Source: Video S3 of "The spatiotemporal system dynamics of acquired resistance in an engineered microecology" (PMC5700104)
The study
The authors built two non-motile E. coli strains. The "killer" constitutively makes the diffusible quorum-sensing molecule AHL. The "prey" carries a circuit in which AHL bound to LuxR switches on lysis protein E; arabinose and IPTG induce LuxR. They follow growth of the strains over space and time on rich agar plates.

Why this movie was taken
It is a control. Prey (strain DZ10) alone was spread uniformly over an LB plate containing arabinose (0.5%) and IPTG (2 mM), with no killer and no AHL dotted at the centre. The medium also holds glucose, doxycycline, ampicillin and chloramphenicol. The whole plate (8.5 cm across in the standard setup) was imaged at 37 °C on a flatbed photo scanner, one frame per hour; the printed clock runs from 0 to 58 hr. These are ordinary scans, not fluorescence. In some of the paper's videos a red overlay marks the estimated rate of brightness change; the Methods name only S1 and S4, so whether the red tint here is that overlay is unsure.

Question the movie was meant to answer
How does induced prey grow across the plate over time when neither killer nor AHL is added?

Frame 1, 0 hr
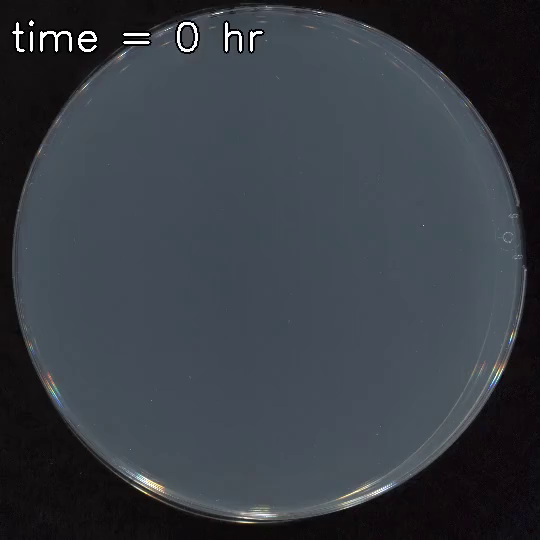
The plate carries a freshly spread seeding of prey *E. coli*, still too sparse to scatter measurable light: the agar looks smooth and nearly clear from centre to rim, with no lawn, colonies or central spot. How evenly the cells landed cannot be judged yet. They should be adapting to the fresh medium or starting to divide, though a whole-plate scan cannot separate these.

Because the prey cannot swim, each founder's descendants should pile up where it landed, so opacity will report local biomass. LB amino acids and glucose feed growth, while the antibiotics presumably select for cells that keep the circuit. Arabinose and IPTG induce LuxR, although glucose may dampen the arabinose response through catabolite repression. LuxR normally needs AHL to activate its target promoter, here driving lysis protein E. In phage φX174, E blocks MraY, an enzyme of peptidoglycan precursor synthesis, so growing cells burst as their walls fail.

With no killer and no added AHL, the circuit is armed but lacks its trigger. The control asks whether prey then fill the plate evenly, or whether leaky E expression, the burden of making LuxR, or nutrient limits hold growth back. Growth through the centre would argue that an empty zone around a killer needs the killer's signal; patches or delay would point to causes within the prey or medium.

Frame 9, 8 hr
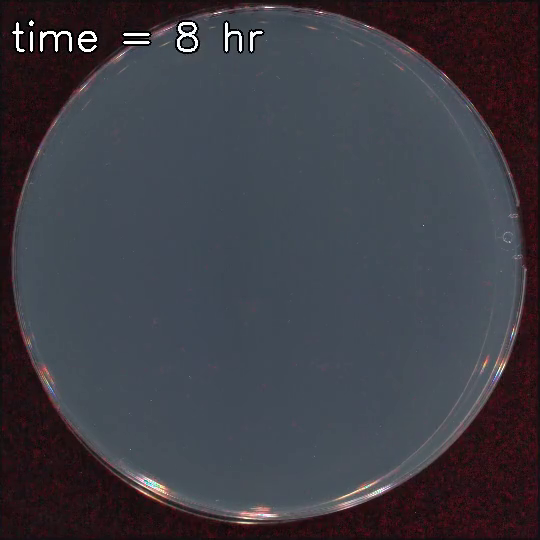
The prey have not yet built a visible lawn: after 8 hours at 37 °C the agar is as clear as at the start, with no haze, colonies or gradient from centre to rim. The tint that appears from 5 hr also covers the empty scanner bed outside the dish, so it cannot by itself be read as growth.

Clear agar does not mean idle cells. A founder can double many times before its descendants scatter enough light for a flatbed scan, so lag and hidden exponential growth look alike here. Still, healthy *E. coli* on rich medium can divide every 20–30 minutes, giving at least 16 doublings in 8 hours if they started at once. The silence therefore suggests a long lag, slow division or very sparse seeding. The three antibiotics and the cost of maintaining the circuit and making LuxR probably slow growth; leaky E could also remove some cells, but nothing here shows lysis.

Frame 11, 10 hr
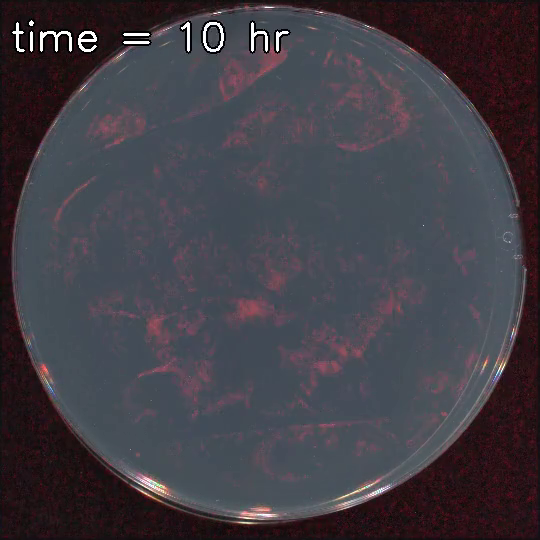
The prey's hidden growth is now becoming detectable, first where local populations are probably densest. A patterned tint, unlike the uniform background tint, marks scattered patches at 9 hr. By 10 hr these have strengthened in place, and more patches, arcs and long streaks have joined them. In Video S1, where marked and unmarked views run side by side, the same tint follows the brightness gained over roughly the previous four hours. Here it should therefore mark recent biomass gain, not total biomass; the agar beneath has barely clouded, and it brightens in the same patches.

The streaks and curved edges look like spreader strokes and drying inoculum, so the seeding was probably uneven. Because non-motile daughters stay put, growth preserves that deposit: at the same doubling time, a fourfold denser area reaches the detection threshold two doublings sooner. The still-dark areas are therefore probably just behind, though local differences in lag or moisture could contribute. No front spreads from the centre, as expected without a central AHL source, and nothing indicates lysis.

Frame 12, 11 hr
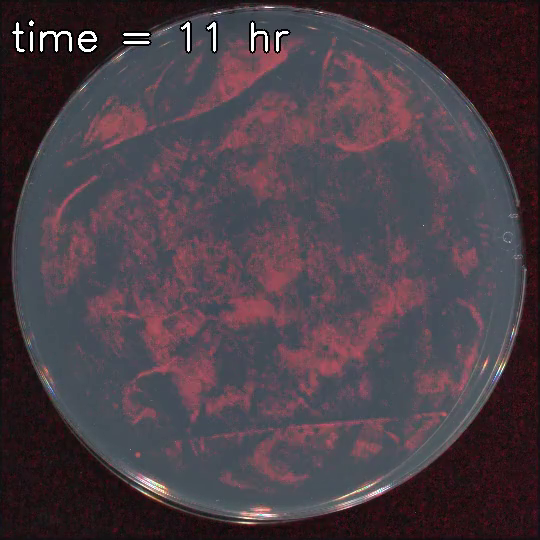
The prey are now in rapid visible growth over much of the plate. The patches seen at 10 hr have intensified, and the sparser ground between them has lit up in many places at once. Because the tint sums gain over several hours, its strengthening alone does not show acceleration. The pale haze itself does show fast growth: across the middle its added brightness has about doubled since 10 hr, as expected while most cells keep dividing and nutrients are not yet limiting.

This is not migration: colonies of non-motile *E. coli* typically widen by well under a millimetre per hour, yet new patches arise many millimetres from older ones, and the long seeding edges hold their positions. Each newly lit area was probably seeded a few-fold thinner and crossed the detection threshold a doubling or two later. The gaps and outer margin remain behind, probably because few cells landed there.

Growth includes the plate's middle, so LuxR induction without added AHL is not preventing net growth there, although slight leaky lysis could go unseen.

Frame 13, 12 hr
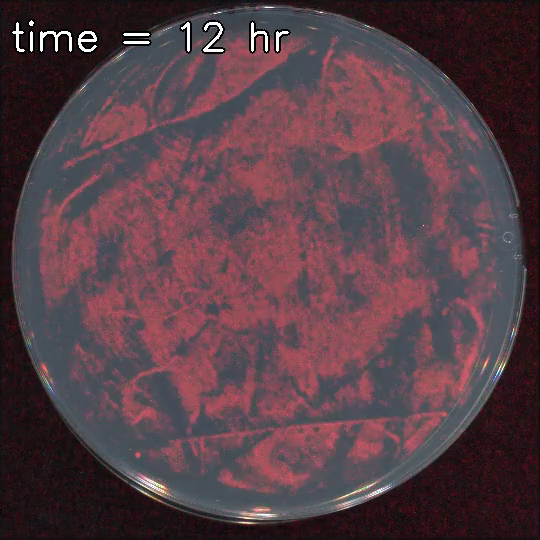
The prey are now growing detectably over most of the plate: within an hour the thinner-seeded ground has caught up, and the separate patches have merged into a nearly continuous field. This filling-in appears throughout the gaps at once, including the middle, which supports staggered threshold crossing by stationary populations rather than spreading. The remaining dark lanes beside the long seeding edges, the scattered holes and the outer margin probably received fewest cells.

The plate's haze is thickening at its fastest so far, but the patches that lit first are already slowing. Their tint has barely intensified, and the haze beneath added about a third less this hour than the hour before. Dense cells may be leaving exponential growth as they deplete local nutrients or oxygen, or acidify the agar by fermenting glucose. The cost of making LuxR, or E leaking at higher cell density, could also slow them. Optical saturation is unlikely in so thin a haze. No patch is clearing, but leaky lysis that merely offsets growth would look like slowing.

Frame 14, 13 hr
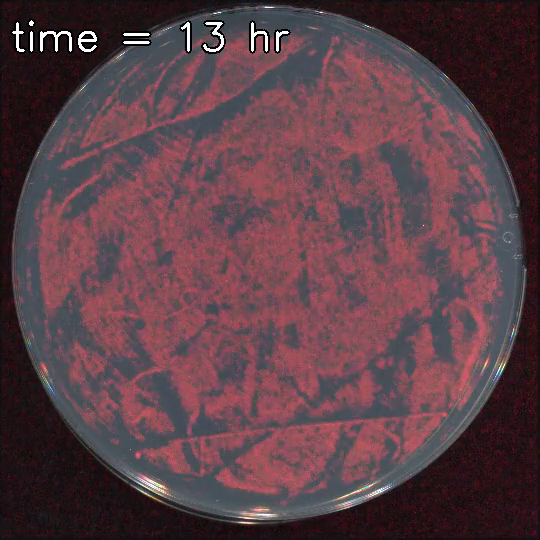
The prey are still filling in thinly seeded ground, while the areas that led have nearly stopped thickening. The remaining gaps have narrowed, growth now reaches farther into the outer margin, and roughly millimetre-wide spots have strengthened inside the lane toward the lower right rim. Those spots are probably growth from one or a few founders. Gap edges have closed in by a millimetre or more in places, too fast for non-motile colonies to push outward, so seeding probably thins gradually toward each gap.

The early patches keep a strong tint, now finely mottled, but that tint still carries growth from earlier hours. The haze itself gained almost nothing in the very first patches this hour, and across the middle it rose at under half the previous hour's rate. Crowded cells may be depleting nutrients or oxygen; circuit burden or leaky E could also brake them. Mottling is not lost biomass, so it does not indicate lysis. Induced prey without AHL thus keep expanding their population, including in the centre, but already more slowly there.

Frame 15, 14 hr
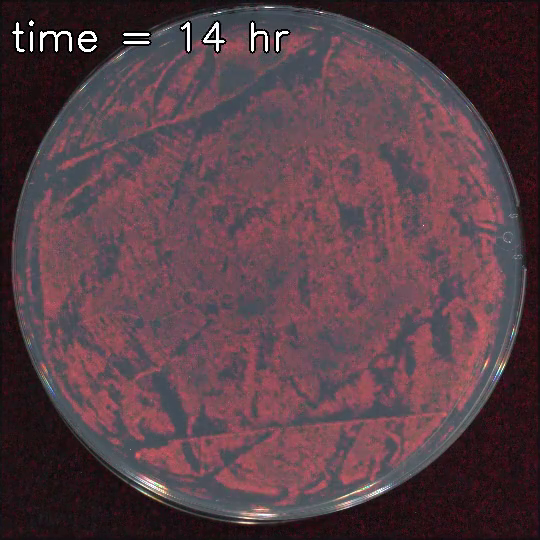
The prey across the interior are now close to the end of their first growth, while later populations near the rim keep adding biomass. The middle's haze is thickening at only about a third of its 12 hr rate; the outermost ring is gaining about twice as fast as the middle. The tint, which trails by a few hours, has only begun to show this: it has dulled across much of the middle and along the upper seeding edge, and nearly gone from patches that were strongly lit at 13 hr, including one just below the centre and one beyond the upper edge. Meanwhile, streaks toward the rim have strengthened or newly appeared.

Dark areas therefore now include both sparse ground that has not yet grown detectably and dense ground whose growth has stopped.

Slowing roughly follows the order of starting, which fits crowding: dense cells probably exhaust local sugars, amino acids or oxygen, or acidify the agar. A pause while switching from glucose to other carbon sources is possible. Leaky E could contribute, but there is no visible lysis, and the scattered slowing shows no front from the centre.

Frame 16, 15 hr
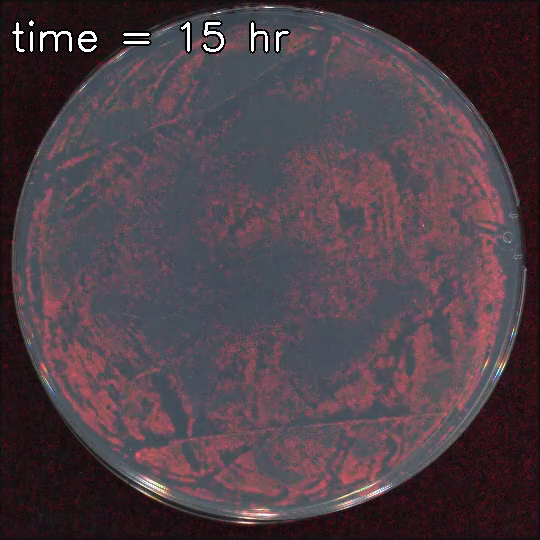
The interior prey have essentially stopped thickening, and most growth now lies toward the rim. The tint has vanished from centimetre-wide areas above, left of and below the centre, joining the few patches that lost it at 14 hr. This disappearance is late news: the middle's haze gained only about a tenth as much this hour as around 12 hr, having already slowed over the two hours before. The outermost ring is still gaining, several times faster than the middle. Growth there and around interior gaps probably lasts longer because cells started sparser.

A quick halt fits exponential growth against a finite supply: the last doubling uses about as much nutrient as all earlier ones combined, so areas with similar seeding can run short almost together. Oxygen limitation, acid, or E leaking as cells crowd could act similarly.

The newly untinted lawn remains paler than the sparse lanes and keeps its haze, so its biomass has stayed. That argues against mass lysis, though slight leaky E killing balanced by growth would be invisible. The slowdown appears in several separate areas, again with no front from the centre.

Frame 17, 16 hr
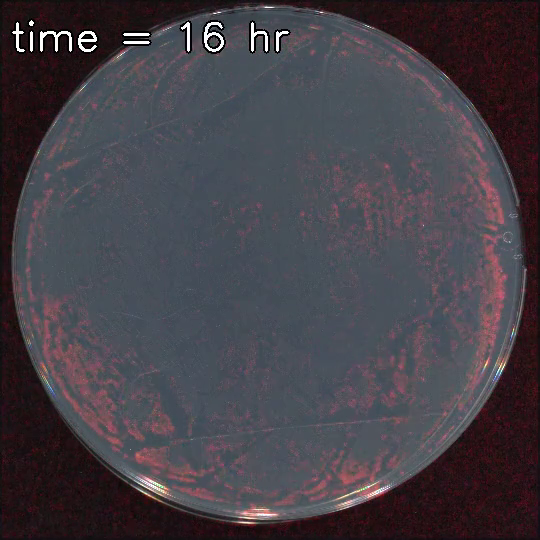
The prey lawn's first growth is now over through the interior and nearly over at the rim. The tint has fallen to faint specks inside, while it persists mainly as a broken band inside the rim, strongest at the right and lower left, where sparser, later populations added the last visible haze.

The lawn has stopped remarkably thin. On another plate of prey alone in this study (Video S5, whose legend does not say whether it was induced), the lawn brightens about four times as much before levelling and gives a continuous, dense sheet. If the media are comparable, nutrients alone should not stop this lawn so early; LuxR burden or leaky E becomes a stronger candidate. In another *E. coli* circuit, uninduced leakage of E from a lux promoter was enough to check dense cultures (PMC2912849).

Local depletion may still shape the pattern: small molecules need several hours to diffuse five millimetres through agar, so dense neighbours could drain narrow gaps that never lit up, although some gaps may simply hold few cells. The slowed lawn stays evenly pale with no clearing, which favours arrest, or death balanced by growth, over mass lysis.

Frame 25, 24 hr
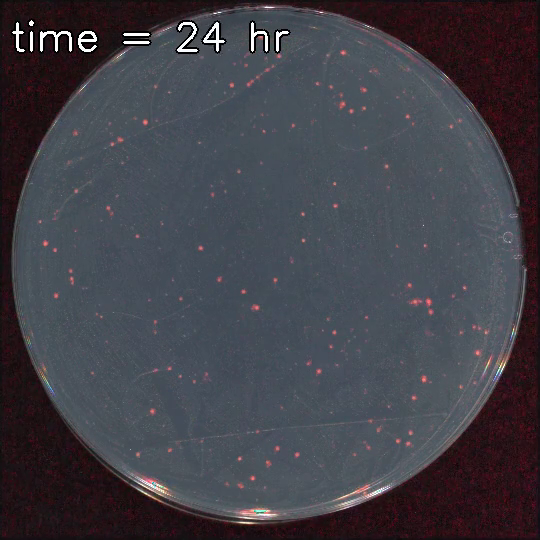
The prey lawn has stopped rapid growth, while rare subpopulations within it are now outgrowing their neighbours. The last tint at the rim is gone by 19 hr. The first fixed foci appear at 18 hr and a few dozen are visible by 19 hr; they strengthen, and more join them, giving roughly 150–250 scattered foci, many under a millimetre wide, by 24 hr. These are probably colonies, each founded by one or a few cells.

Because they arise inside the arrested lawn, including its middle, usable nutrients must remain there, which weakens nutrient exhaustion as the sole brake. The prey may instead be held back by LuxR burden or leaky E, since raising LuxR also raises activity of its promoter without AHL (PMC8224577), and leakage of E from a lux promoter can by itself lyse dense *E. coli* (PMC2912849). Mutants that lose LuxR or E function would then escape. Alternatives include variants able to use leftover nutrients, late growth of sensitive cells as ampicillin is degraded, and contaminants. The lawn shows no clearing, so mass lysis remains unsupported; sequencing or re-exposing the colonies to AHL would test escape.

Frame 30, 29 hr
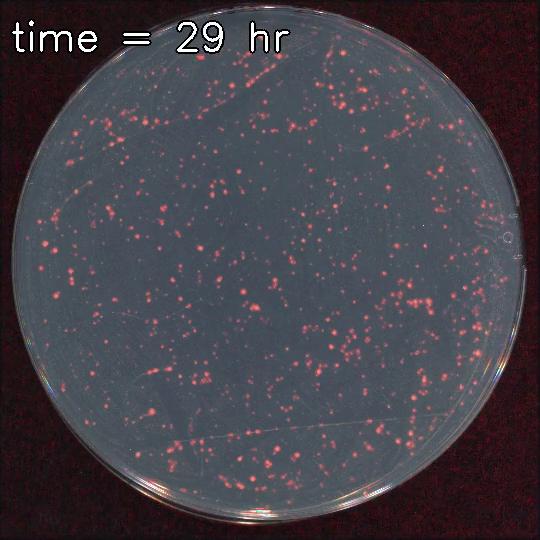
A growing number of subpopulations are now escaping the arrest that holds the rest of the prey lawn. Between 24 and 29 hr the growing foci rise from about two hundred to about seven hundred, with new ones joining throughout, including near the centre. Earlier foci stay in place and keep gaining opacity, yet most remain under a millimetre wide, as expected for non-motile colonies.

The foci track the lawn that preceded them: they are about seven times as dense where the first growth was strongest as where it was faintest, and some line up along seeding marks. That makes stray contaminants less likely and fits rare escapees whose number follows the number of prey cells. Hundreds of loss-of-function mutants could plausibly arise among the billions of cells a lawn can hold. Their staggered appearance could reflect different mutation times, lags or growth rates. Ampicillin breakdown or regrowth on leftover nutrients could also release cells gradually; some foci appear beside older ones, but many arise in isolation, so local rescue by neighbours cannot explain them all. The lawn between foci shows neither clearing nor renewed rapid growth.

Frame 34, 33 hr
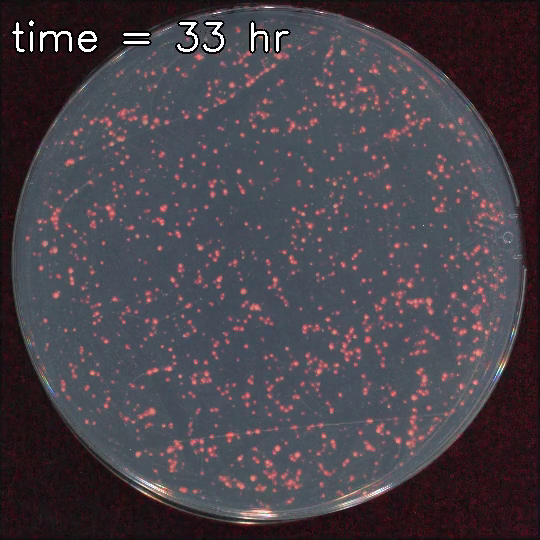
The escaping prey keep building colonies, and later ones are now catching up with the first. Between 29 and 33 hr the foci rise from several hundred to roughly a thousand across the plate, including the middle. Many that stand out now were already faint specks at 29 hr, so part of this rise is founders crossing the detection threshold late rather than fresh escapes.

The oldest colonies widen little and several now have paler centres. Their crowded cores may be slowing as oxygen and nutrients run short, leaving most growth at the edge; dense biomass showing through the tint could look similar.

Several large early colonies, including one near the plate's centre and one at the left, still lack a ring of satellites. That weakens local ampicillin breakdown as the main cause and favours heritable escape, though plate-wide release remains possible. The lawn between colonies stays arrested without clearing.

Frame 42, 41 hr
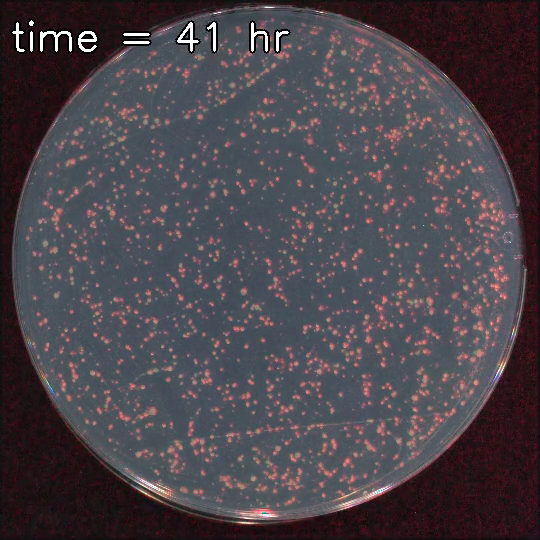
The escaped colonies are now slowing, roughly oldest first, while late-starting ones are still growing. Between 33 and 41 hr many large early colonies, including those near the centre and at the left, lose much of their rate-like tint and remain as pale, dense spots. They have probably kept their biomass, so this looks like slowing rather than lysis. Meanwhile, younger colonies stay tinted and faint new specks appear between them, even in sparsely populated ground.

The older colonies have widened little and mostly remain about a millimetre across, small for *E. coli* given this long on fresh rich agar. The surrounding lawn has probably already taken much of the food, leaving enough for each escapee to build only a small colony, with poor oxygen supply inside it adding a further limit. Even fairly isolated early colonies slow, so crowding by other colonies cannot be the whole cause. Nutrient depletion therefore deserves more weight than I gave it at 24 hr, alongside burden or leaky E. The lawn between colonies remains arrested, without clearing.

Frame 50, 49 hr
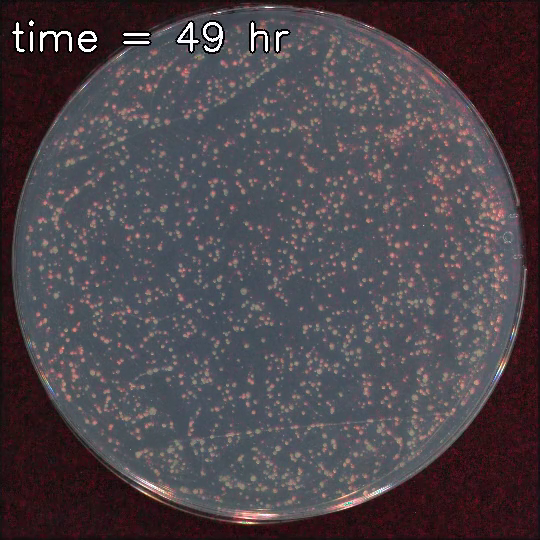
The escaped colonies are now slowing across most of the plate. Their combined opacity rises steadily until about 46 hr and much less afterward, leaving over a thousand pale, dense spots that have widened little. The tint fades unevenly: it jumps at 46 hr over the whole plate and the bare scanner bed, so that flare is not a burst of growth.

Slowing still runs from oldest to youngest. Colonies that appeared by about 25 hr have almost stopped gaining opacity by 44–46 hr; those from about 30–35 hr do so by 48–49 hr, and the faint specks between larger colonies are still gaining at 49 hr. Yet colonies that appeared many hours apart are slowing within a few hours of each other, and the late ones do so while still small. That probably reflects a shared, shrinking supply: over eight hours small nutrients diffuse about half a centimetre through agar, farther than the roughly one-millimetre spacing of colonies, so neighbours draw on one pool. Accumulated waste or drying agar could also contribute. Saturated scattering in thick colonies could hide some growth.

Neither colonies nor lawn are clearing, so there is still no sign of mass lysis without AHL. The lawn also has not resumed rapid growth.

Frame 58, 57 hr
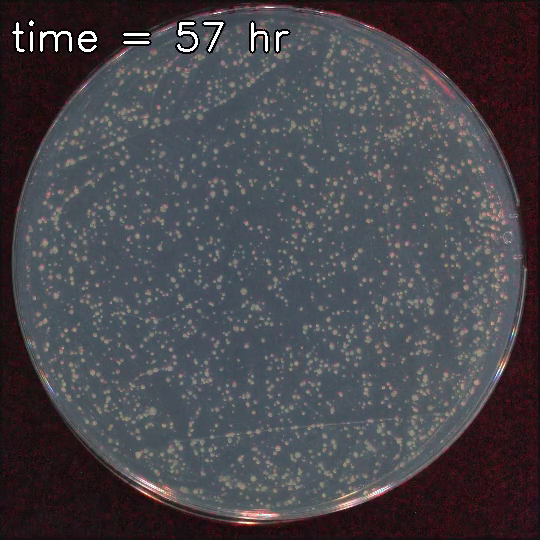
The escaped colonies have now stopped growing visibly across the whole plate, and the prey population is close to a plateau. The sharp loss of tint between 49 and 50 hr exaggerates the change: most colonies had already nearly stopped gaining opacity, and the drop comes just as the 46 hr flare leaves the overlay's trailing window. Only the youngest, faintest colonies gain a little more, until about 53 hr. Weak tint lingers toward the left and right rims, but colonies there level off at the same time as those in the centre, so it does not mark lasting growth.

Late colonies thus stop soon after the old ones and at smaller size, which fits exhaustion of a shared pool, although accumulated waste or drying could contribute. The lawn between colonies has not cleared. It has brightened slightly since about 29 hr, more near colonies, so stray light from them or very slow thickening could explain it.

Induced prey without AHL therefore grow in two waves, a thin lawn and then scattered colonies, without visible mass lysis. Colonies appearing late beside a killer would thus not by themselves show selection by AHL. Whether these colonies are circuit mutants remains untested.

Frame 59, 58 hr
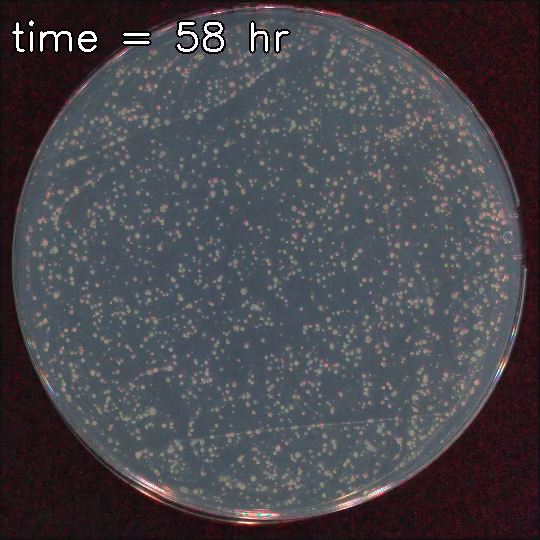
The prey remain at their plateau: over this last hour no colony visibly widens, appears or clears, and the lawn between them stays thin and arrested. Some colonies toward the upper right look slightly more tinted, but a one-hour change this small is within the overlay's flicker and does not show renewed growth.

A steady plateau means net biomass has stopped changing, not that every cell is idle or alive. Starved *E. coli* typically persist in stationary phase, with some dying and others living on what the dead release, and slow turnover of that kind, including a little leaky E lysis, would be invisible here. What the control does rule out is widespread or centre-out clearing without killer or added AHL. It leaves open why the lawn stopped so thin while scattered colonies grew on; plating those colonies onto AHL would test whether they have lost the lysis circuit.

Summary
Induced prey make LuxR, but without AHL it should barely activate lysis protein E, so the cells should grow where they land. The prey gave no visible sign of growth through 8 hr, then appeared from 9–10 hr where seeding was probably densest. By 12 hr growth was detectable across most of the plate. Distant areas lit up together, as expected of non-motile populations crossing a detection threshold rather than spreading. In Video S1, which pairs marked and unmarked views, the tint follows brightness gained over roughly the past four hours, so here it lags growth and its sudden losses look later and sharper than the slowing itself.

The haze thickened fastest around 11–12 hr. It nearly stopped across the interior by about 14 hr and at the rim by about 16 hr, leaving a thin lawn. Scattered colonies rose within it from 18 hr: roughly 150–250 by 24 hr, about 700 by 29 hr, about a thousand by 33 hr and some 1,500 by 58 hr. They levelled off from oldest to youngest, mostly between 44 and 53 hr. I saw neither lawn nor colonies clear. Circuit burden or leaky E could explain the lawn's early arrest; nutrient depletion alone fits poorly.

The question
Without killer or added AHL, induced prey grow across nearly the whole plate, including the centre, in two waves: a patchy, thin lawn (9–16 hr), then over a thousand dense colonies that plateau by about 53 hr. The 12, 16, 33 and 58 hr frames show this best. The key contrast is the centre: on the plates with central AHL (Video S2) or killer (Video S1), the zone around the source never forms a visible lawn, whereas here it grows like the rest. Lack of clearing is weaker evidence, because no established lawn visibly clears on those plates either. The movie only partly answers how well the prey grow, because brightness is not calibrated biomass, and slow growth or balanced death would be invisible. With no plate known to be uninduced, it cannot show whether induction delays or limits growth. The uneven growth also suggests that seeding was not truly uniform.

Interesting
1. The lawn stops thin, yet colonies later grow within it, so usable resources remained. A plate of prey alone in the same study (Video S5, induction not stated) made a lawn about four times brighter, with no comparable wave of colonies. LuxR burden or leaky E may hold back most cells: LuxR raises its promoter's activity even without AHL (PMC8224577), and leakage of E from a lux promoter can limit dense *E. coli* (PMC2912849). I am confident of the arrest, but unsure of its cause. Compare uninduced and E-deleted prey, with live/dead counts and added nutrients.

2. Over a thousand colonies outgrow the lawn, and by 29 hr they are about seven times as dense where the lawn first grew strongest as where it was faintest, as expected if escape tracks cell number. They may be mutants lacking LuxR or E function; heritable escape is plausible but unproven. Later colonies are rarer within about a millimetre of early ones than chance predicts, partly because touching colonies merge, so satellites fed by ampicillin breakdown are not the main source; leftover-nutrient use could contribute. Restreak colonies with inducers, with and without AHL, sequence the circuit, and run fluctuation tests to separate pre-existing from new variants.

3. Colonies that appeared many hours apart level off within about nine hours of each other, oldest first, and the late ones stop smaller (about 0.6 mm against 1.2 mm for the earliest well-separated colonies). That suggests a shared, shrinking supply more than a fixed colony lifespan. I am moderately confident, because thick colonies may saturate. Add nutrients or buffer locally, or replate colonies on fresh agar, and measure regrowth.

